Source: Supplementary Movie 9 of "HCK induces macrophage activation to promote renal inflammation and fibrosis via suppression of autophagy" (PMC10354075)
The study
The authors use knockout mice, cultured macrophages and inhibitors to test what HCK, a SRC family kinase, does in macrophages and in mouse models of kidney injury.

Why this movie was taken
It is one of 12 movies of mouse bone marrow-derived macrophages (BMDMs) in 3D Matrigel: WT (1-4), HCK knockout (5-8) and inhibitor-treated (9-12). This one is from the group pretreated with dasatinib, a non-selective HCK inhibitor. Single panel, no fluorescent marker described: projected z-stacks (30 µm intervals), 8-bit with intensity thresholds set, analysed with TrackMate in ImageJ. Each circle marks one detected cell (object diameter set to 40 µm); coloured lines are cell tracks. Images were taken every 3 min for 10 h; the methods say the first 15 were removed, which fits the 185 frames here. No clock or scale bar is visible in the frames supplied.

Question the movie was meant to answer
How do dasatinib-treated macrophages move in a 3D matrix, and how does their velocity compare with that of untreated WT and HCK knockout cells?

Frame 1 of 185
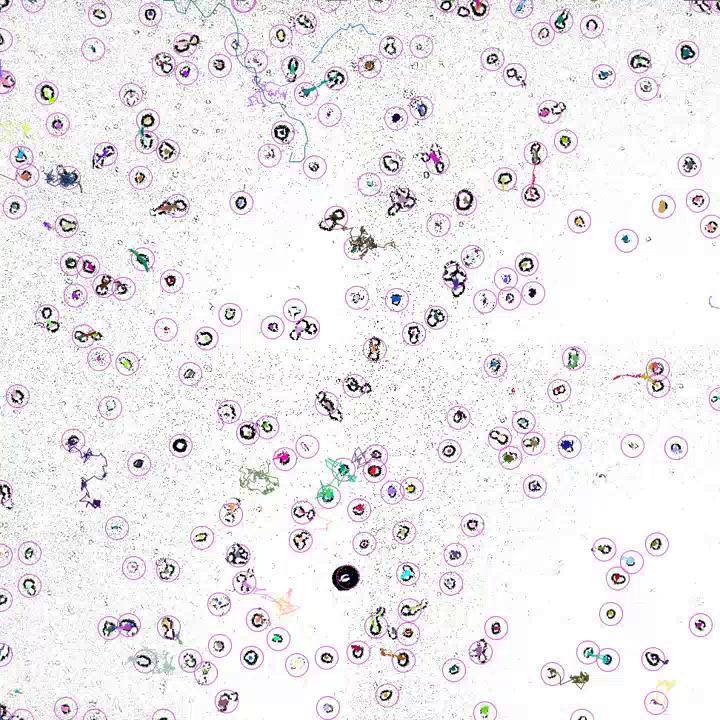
These are mouse bone marrow-derived macrophages embedded in Matrigel, a laminin- and collagen IV-rich basement membrane gel. To move through such a dense matrix, macrophages in other studies extend actin-driven protrusions, grip and remodel the matrix through integrins and podosomes, and partly digest it with proteases. SRC family kinases, including HCK, relay adhesion signals to the actin cytoskeleton, and HCK supports podosome organisation and mesenchymal-type 3D migration. Dasatinib blocks HCK but also SRC, LYN, ABL and other kinases, so any slowing cannot be assigned to HCK alone. The experiment asks how far and how fast these cells travel over 10 h.

At the start, most cells are compact and rounded, scattered singly through the gel, with a few in doublets or small clusters and a minority elongated. Few show long protrusions, although thresholding could hide thin ones. Tracks are already drawn, some away from any currently detected cell, so they probably show each path over the whole recording. Most are tight tangles within about one cell diameter, suggesting local jostling with little net travel; only a few are long and directed, and some of those could be passive drift or linking errors. Speed relative to WT or knockout cells cannot be judged here.

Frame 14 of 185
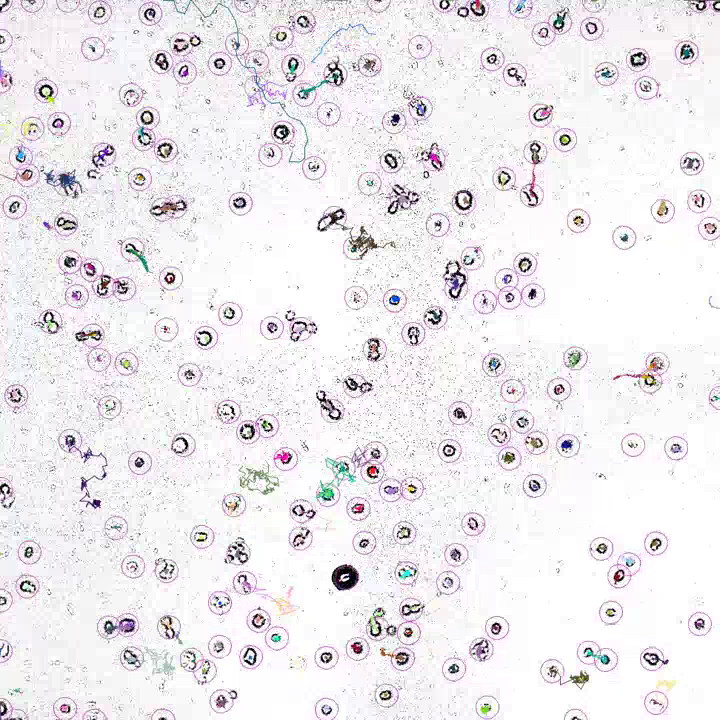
Most of the macrophages stay where they are over roughly 39 minutes, changing outline by less than a cell diameter, but a few compact ones travel from the start, so dasatinib has not abolished 3D migration. One near the top of the field leaves its site at once and passes a stationary neighbour. It covers about two and a half 40 µm circle diameters, roughly 100 µm at near 3 µm/min, to reach another stationary macrophage. In the upper left, a small rounded macrophage also leaves a neighbour's side and roams past an elongated cell or pair. The fixed neighbours rule out gel drift. Such compact, moving cells could be squeezing through pores with little adhesion, though no pore is visible.

Another, in the left half of the field, holds its place for the first half of the interval. It then shifts by roughly 20 µm along a path already drawn, which supports the reading that tracks cover the whole recording. Whether dumbbell profiles are stretching single cells or touching neighbours cannot be resolved in projection.

For the confined majority, blocked SRC family signalling could weaken adhesion turnover and matrix remodelling, but dense gel alone could also hold cells in place. Faint detections come and go, so some jagged tracks may reflect linking.

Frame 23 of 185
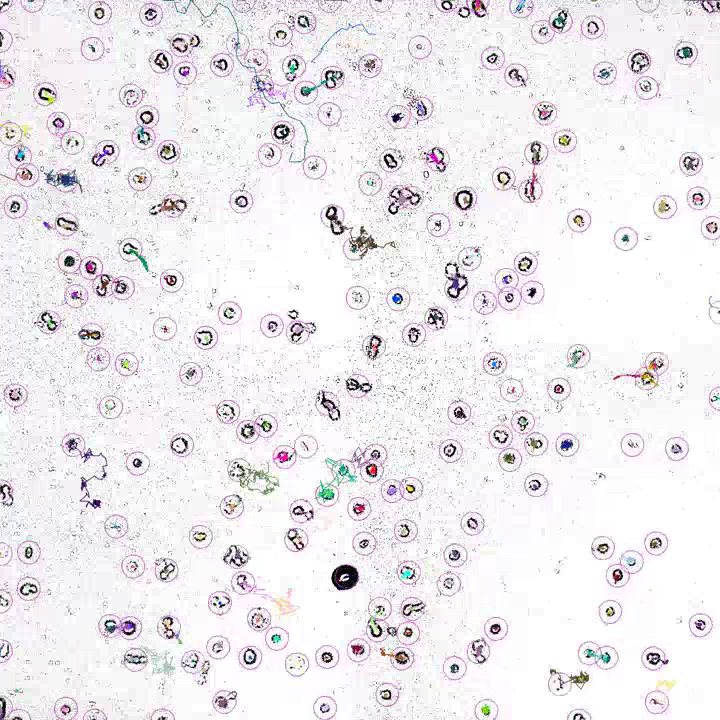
Sustained travel and reversible shape change go on side by side in these dasatinib-treated macrophages. Near the top of the field, a compact macrophage emerges from the far side of the stationary cell that the early migrator had reached, apparently the same one continuing. In the last 18 minutes it moves about 85 µm, at over 4 µm/min, slipping between fixed neighbours. Its polarity therefore persists through a cell contact. In other work, macrophages that move fast while rounded use a ROCK-dependent amoeboid mode that does not need HCK (PMC4594015), which would fit but is not shown here. The small upper-left rover also advances, by nearly two circle diameters.

The elongated macrophage in the left half starts at one end of its drawn path, moves most of a 40 µm circle diameter along it in about 15 minutes, then returns almost to its starting point. It may be shuttling within a weak or already opened channel, reversing its front and rear. Such movement raises measured velocity without dispersing the cell.

In the upper centre, an elongated cell or touching pair shortens, re-extends and swings its long axis through a large angle in place. Actomyosin is probably still active despite kinase inhibition. Most rounded cells remain where they were.

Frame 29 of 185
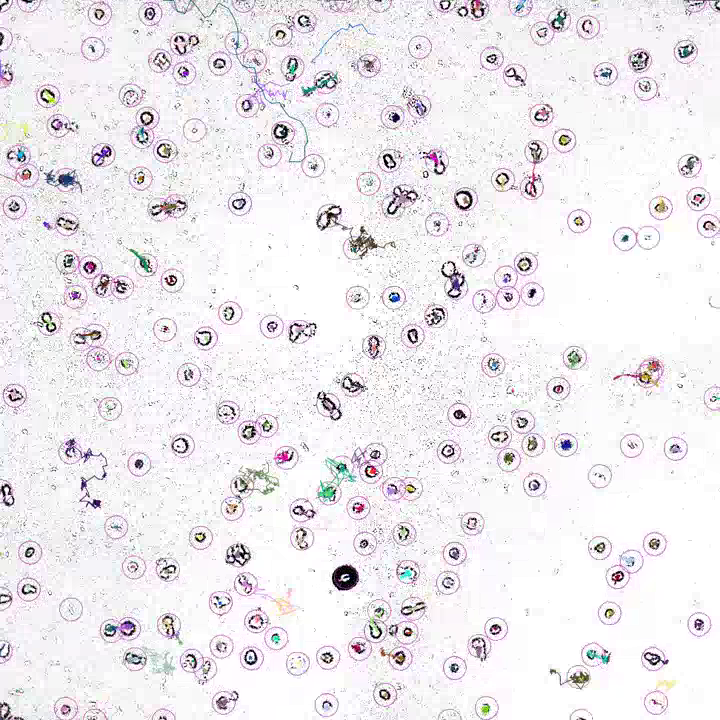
Repeated shuttling is now the clearest behaviour: the left-hand macrophage described earlier makes another run along the same short path. It covers most of a 40 µm circle diameter, chiefly over about 6 minutes early in this 18-minute interval, then stalls near the far end. Neighbouring macrophages hold their positions, so this is active movement. Reuse of one route supports a local channel or weakness in the Matrigel that the cell can occupy but not readily extend; matrix opening itself is not visible.

Other macrophages change shape without travelling. Near the upper centre, a dumbbell-shaped cell or touching pair shortens into a broader body within about 6 minutes and stays compact, as expected if cortical actomyosin remains contractile under dasatinib. Below it, another profile lengthens while a small neighbouring outline disappears, which could be contact, a retracted process or loss of detection. Most rounded cells barely move, consistent with weak adhesion-coupled migration, although confinement by the gel would look similar.

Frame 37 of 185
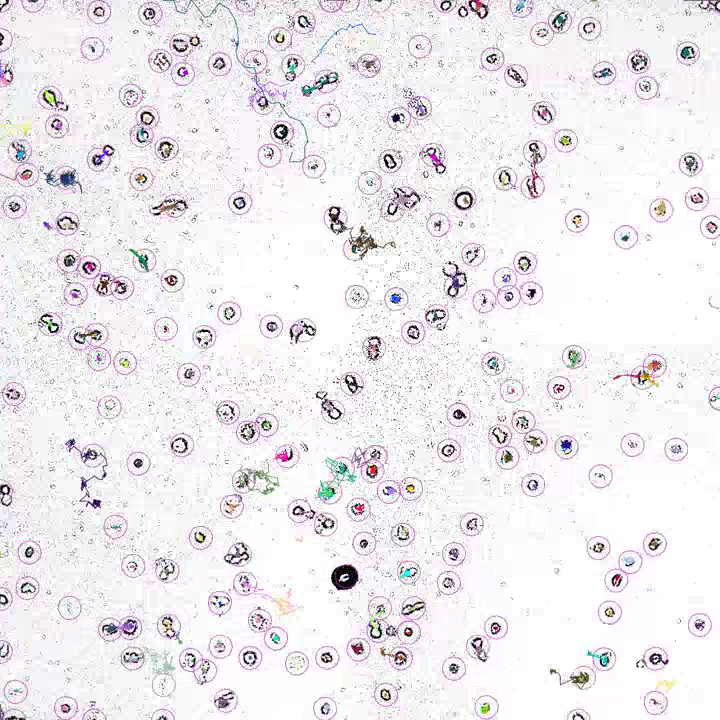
A few dasatinib-treated macrophages still break from local jostling into brief runs, so the drug has not abolished 3D movement. In the lower centre, one holds its place for about 12 minutes. It then moves just over one 40 µm circle diameter, mostly within about 12 minutes, ending obliquely beside a neighbour that stays put, so gel drift is not the cause. Such a pause and burst could mean it squeezed through a gap once contractile force built up, though no gap is visible. Only faint, broken track fragments follow this run, so linking may have split a fast displacement.

On the left, another macrophage shifts nearly a circle diameter along its drawn path. The upper-centre cell or touching pair, described as compact, re-extends into a dumbbell and swings its long axis while barely advancing. Its shortening was therefore reversible, consistent with active actomyosin but little productive traction. Most rounded macrophages stay in place, as before.

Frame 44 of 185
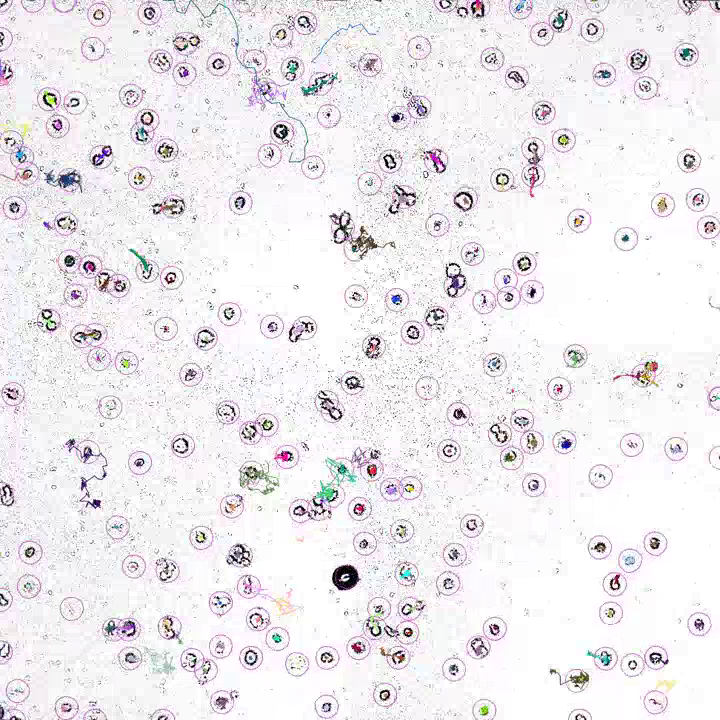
The left-hand macrophage keeps shuttling, so dasatinib has left fast 3D movement possible but not made it persistent. The cell steps to the upper end of its path within about 3 minutes and sits there for roughly 9. It then reverses and runs the full path, about one 40 µm circle diameter, in about 6 minutes, stopping at the opposite end. Turning at the same two ends supports a confined channel with intact matrix beyond it; the cell probably slides inside it using cortical contraction, without needing much matrix degradation.

The lower-centre macrophage that seems to be last interval's runner pauses, then advances again by over half a circle diameter, ending irregular in outline among its neighbours. Its movement is therefore intermittent but progressive.

In the upper centre, the dumbbell broadens into a multi-lobed profile, from spreading or another cell entering the projection. At upper left, a body leaves its partner's side. Small rounded cells had roamed up to their neighbours there earlier, so a passing contact is likelier than division. Most other macrophages stay in place.

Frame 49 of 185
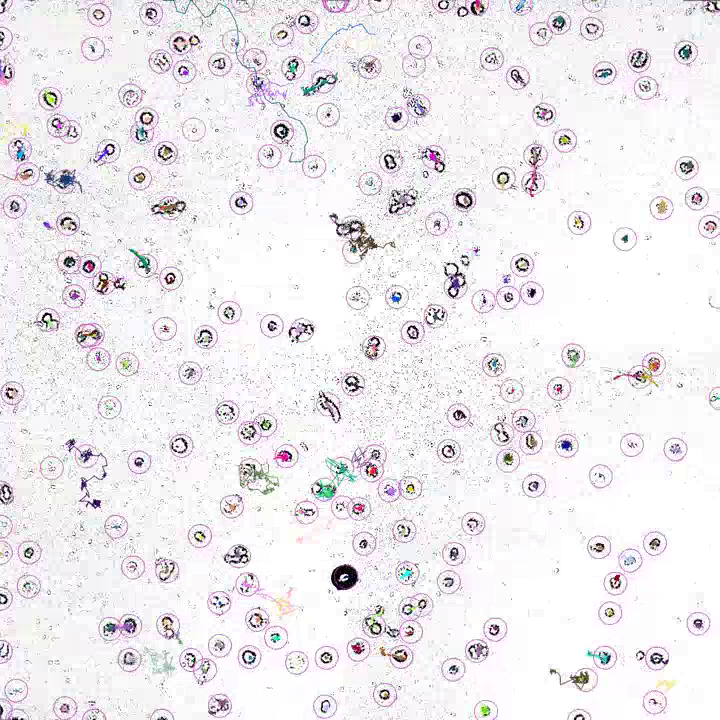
Shape change still outpaces travel in the dasatinib-treated macrophages, but one large cell is beginning to move. In the upper centre, the multi-lobed profile lengthens obliquely within about 6 minutes and shifts by under half a 40 µm circle diameter along its drawn path, toward the dense tangle of track beside it. Near the field centre, another elongated cell or touching pair narrows into a spindle, broadens at one end, then narrows again. Such reversals suggest that the cortex and protrusions remain active but gain too little traction to carry the body far; confinement by the gel could do the same.

Other cells also move. Beside a stationary doublet right of centre, one macrophage stays put for about 9 minutes, then shifts roughly half a circle diameter toward it. Contact or local guidance is possible, but one approach cannot show attraction. In the lower-centre group, an irregular profile gives way to a rounder one nearby, consistent with a protrusive cell retracting after moving, though identities are uncertain there. The left-hand shuttler makes no full run this time, leaving only a short shift back from its turning point.

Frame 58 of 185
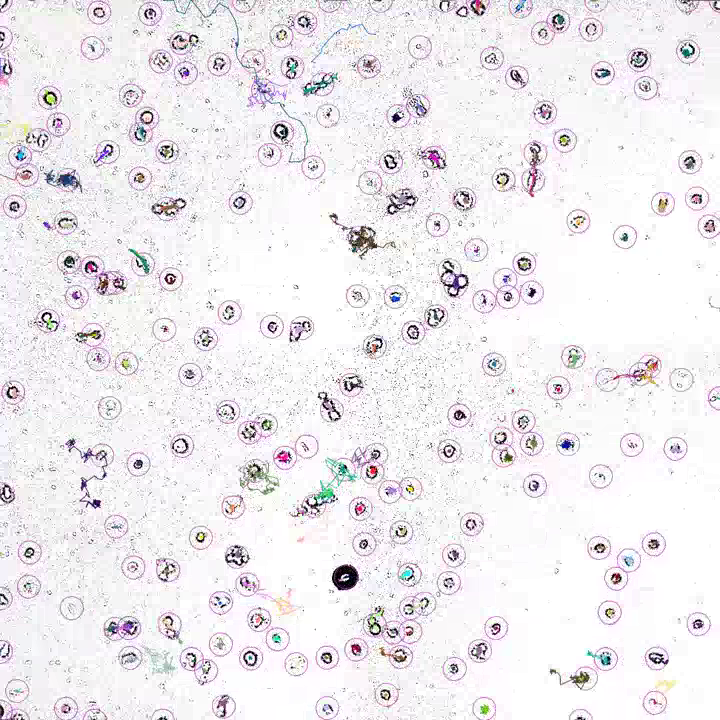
The upper-centre multi-lobed macrophage now turns its shape changes into travel. Over these 27 minutes it draws itself together and moves most of a 40 µm circle diameter along its drawn path into the dense tangle of track, where a small stationary cell already sits. It has thus left the site where it had only stretched and swung before, which argues that its earlier deformations were failed or exploratory advances rather than a fixed inability to move. Probably a protrusion finally found grip or a passable space, though neither is visible.

Near the field centre, the spindle-shaped cell or touching pair shortens and broadens within about 6 minutes, then lengthens again into a narrow-necked dumbbell without leaving its site. Contractility is probably intact, while adhesion or matrix resistance limits the conversion of force into travel.

Right of centre, the doublet becomes a three-lobed group. One lobe briefly reaches toward a small outline beside it, then draws in; this suggests protrusion and contact, but projection could merge cells at different depths. Farther right, an elongated macrophage rounds up late in the interval, beside its neighbour. In the lower-centre group, an elongated, lobed profile replaces separate outlines, so stretching and cell contact cannot be told apart.

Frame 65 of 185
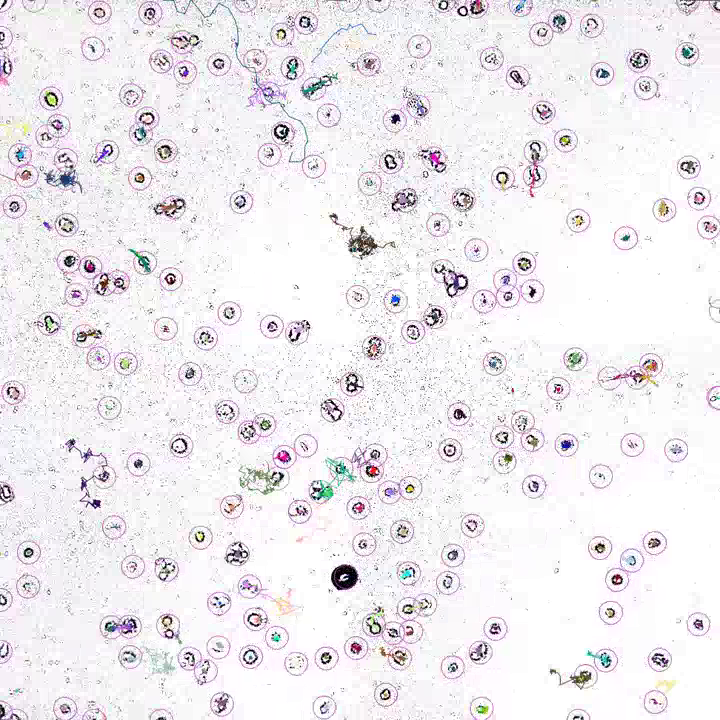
Most dasatinib-treated macrophages remain confined, but a few make real moves in these 21 minutes. On the left, the macrophage on the open, stepwise track below the field's midline shifts by most of a 40 µm circle diameter along that path while its neighbours hold still, so some directed travel persists. Left of the lower-centre group, another stays within its tangled track until the last few minutes, then appears nearly a circle diameter to one side, another pause-and-burst move, although a detection jump could exaggerate it.

The elongated lower-centre profile resolves into two separate bodies, which favours contacting cells over one stretched cell; division is less likely but not excluded.

Near the field centre, the dumbbell-shaped cell or touching pair shortens, re-extends with a narrow end, and finishes compact at the same site. Right of centre, the outer lobe of the three-lobed group draws in and then reaches out again. Probably contractility and protrusion continue, while weak traction or gel confinement limits advance.

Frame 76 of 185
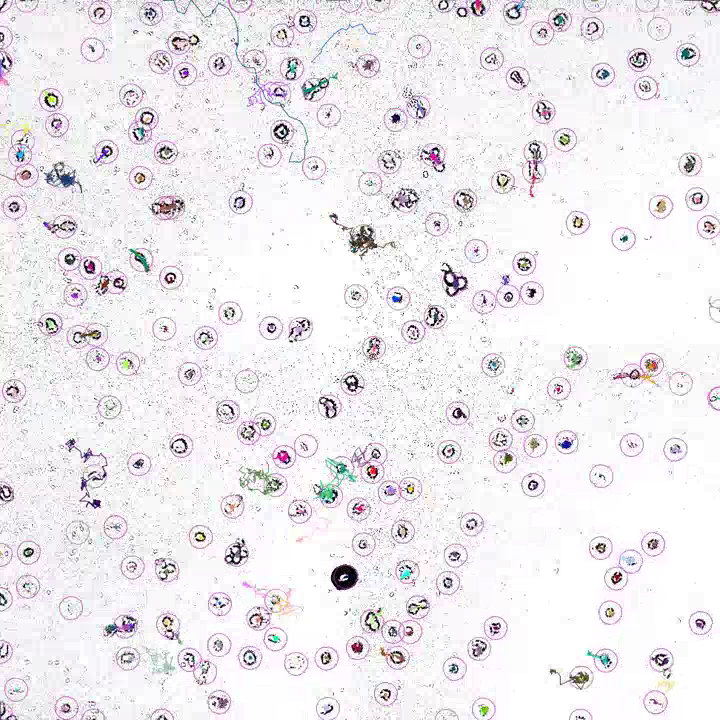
Slow, sustained travel persists in a few dasatinib-treated macrophages, alongside the earlier bursts. In the lower left-centre, one advances in small steps over these 33 minutes, covering just over one 40 µm circle diameter along its drawn path into a tangled region. Its neighbours hold still, ruling out gel drift. The steady advance suggests repeated protrusion and contraction with some residual traction, or an easy route through the gel. On the left, the macrophage on the open, stepwise track shifts about half a diameter farther and elongates.

The macrophage left of the lower-centre group stays near the site it reached earlier, making a detection jump less likely. Beside it, the lower-centre profile stretches, then becomes compact again with little net gain.

Right of centre, the three-lobed group draws into a tight trefoil, while the lower-left multi-lobed body becomes a cluster of rounded lobes. Touching cells rounding up probably explain both, though large blebs could contribute to the latter. Most other macrophages remain confined.

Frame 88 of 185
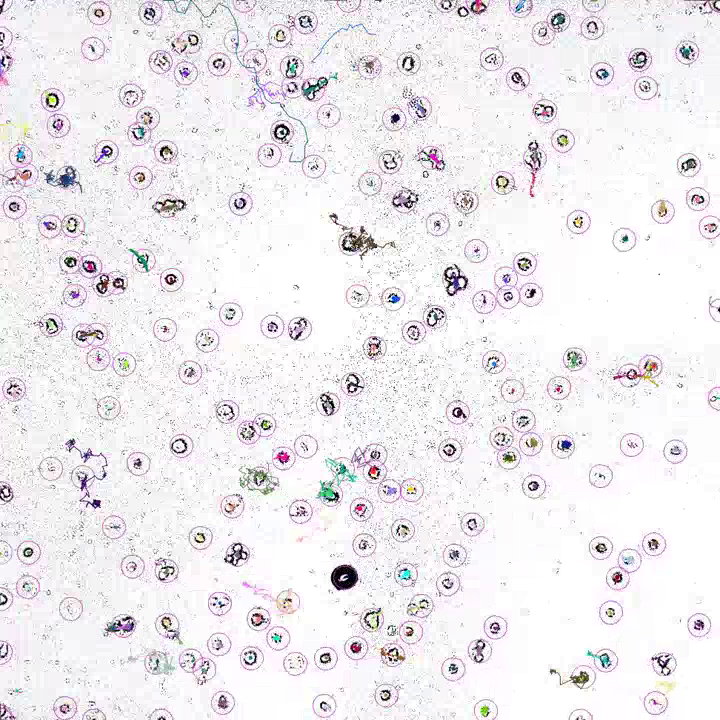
One dasatinib-treated macrophage now crosses open gel quickly, while others still move in bursts that cancel. Coming from near the upper edge of the field in the second half of the interval, a compact cell runs about 130 µm, over three 40 µm circle diameters, in roughly 24 minutes. That is above 5 µm/min, past small outlines that do not move. A rounded cell at this speed would suit low-adhesion squeezing through pores more than podosome-led digestion of matrix, but an easy path or incomplete inhibition would look the same.

The macrophage left of the lower-centre group returns into its tangled track, covering roughly two-thirds of a diameter, then holds. The macrophage on the open, stepwise track shifts about half a diameter early, then stalls as a rounder cell. The left-hand shuttler goes quickly to the upper end of its path, waits about 18 minutes, then runs back to the lower end within about 6. Force generation persists, but polarity or grip probably lapses, or the gel blocks further advance.

In the dense tangle above the field centre, the large macrophage shifts over half a diameter late. At upper left, an elongated profile resolves into two bodies, favouring touching cells that parted. Most rounded macrophages stay in place.

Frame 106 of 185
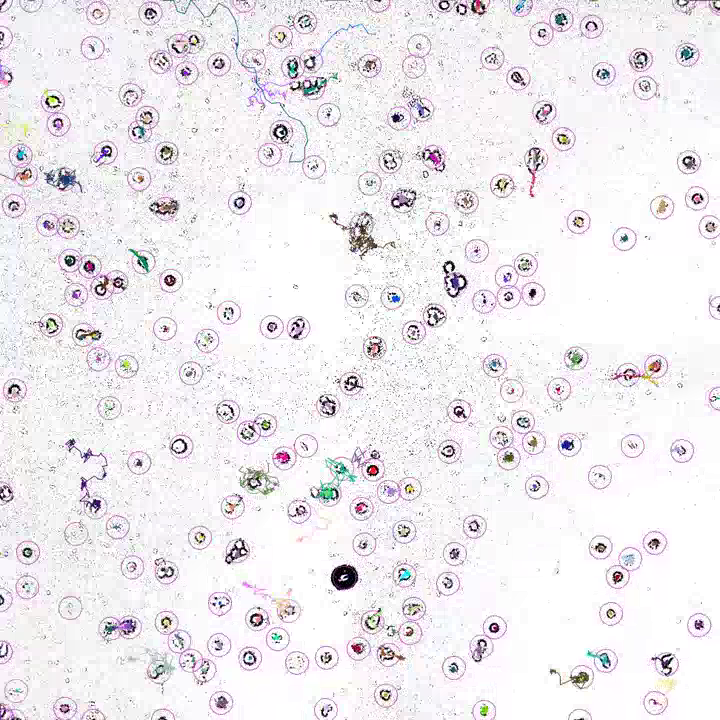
A minority of dasatinib-treated macrophages keeps travelling persistently. The compact migrator near the top of the field holds its course for these 54 minutes. It covers about 170 µm in a straight line, near 3 µm/min or faster along its drawn path, and ends beside a small stationary cluster in the upper left-centre. Keeping direction this long means a stable front and rear, unlike its confined neighbours. A smaller macrophage, which had been wandering beside that cluster, also comes into contact with it.

The macrophage on the open, stepwise track stays near its stalled position for about the first half, then shifts by roughly one 40 µm circle diameter to the lower part of its path. The left-hand shuttler goes to its upper turning point, returns within about 9 minutes and pauses mid-path, further support for a short channel. A lower-left macrophage that had kept to one area also starts to roam.

The large cell in the dense tangle moves most of a diameter early, then stays inside explored ground. Right of centre, the trefoil extends one lobe outward late on; such reopening favours touching cells that can still deform. Weak traction or gel confinement could each explain why most other cells stay put.

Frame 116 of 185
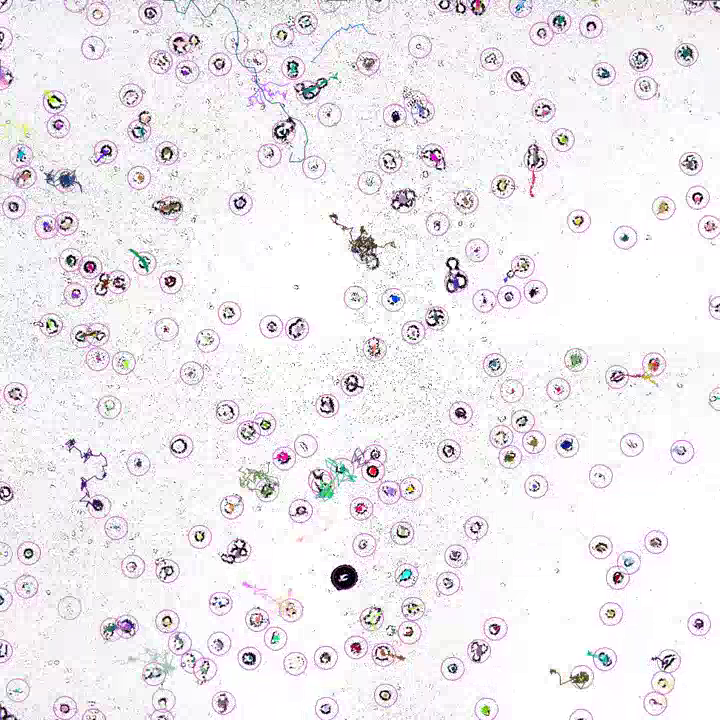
Contact with other macrophages does not stop the fastest dasatinib-treated cell for long. The compact migrator merges in outline with the small upper-left-centre cluster within about 6 minutes. Some 12 minutes later a body of similar size leaves the opposite side and reaches a stationary macrophage below. The cluster returns to nearly its former outline, so this is probably the same cell passing through, although exchange with a member cannot be excluded. Brief, weakly adhesive contact would explain why neither party is carried along.

Elsewhere the mobile cells re-explore ground they already cover. The large one in the dense tangle above the field centre stays at its upper edge for roughly a third of these 30 minutes, then crosses to the lower side, over one 40 µm circle diameter away. The repeatedly used ground may be softened or opened gel, though matrix change is not visible. The macrophage left of the lower-centre group also shifts over half a diameter within its tangle. Far right of centre, one member of a separated pair draws about half a diameter away from its stationary partner.

The left-hand shuttler and the stepwise-track macrophage make no run. The trefoil keeps its extended lobe. Most rounded macrophages remain confined, through weak traction, gel resistance or both.

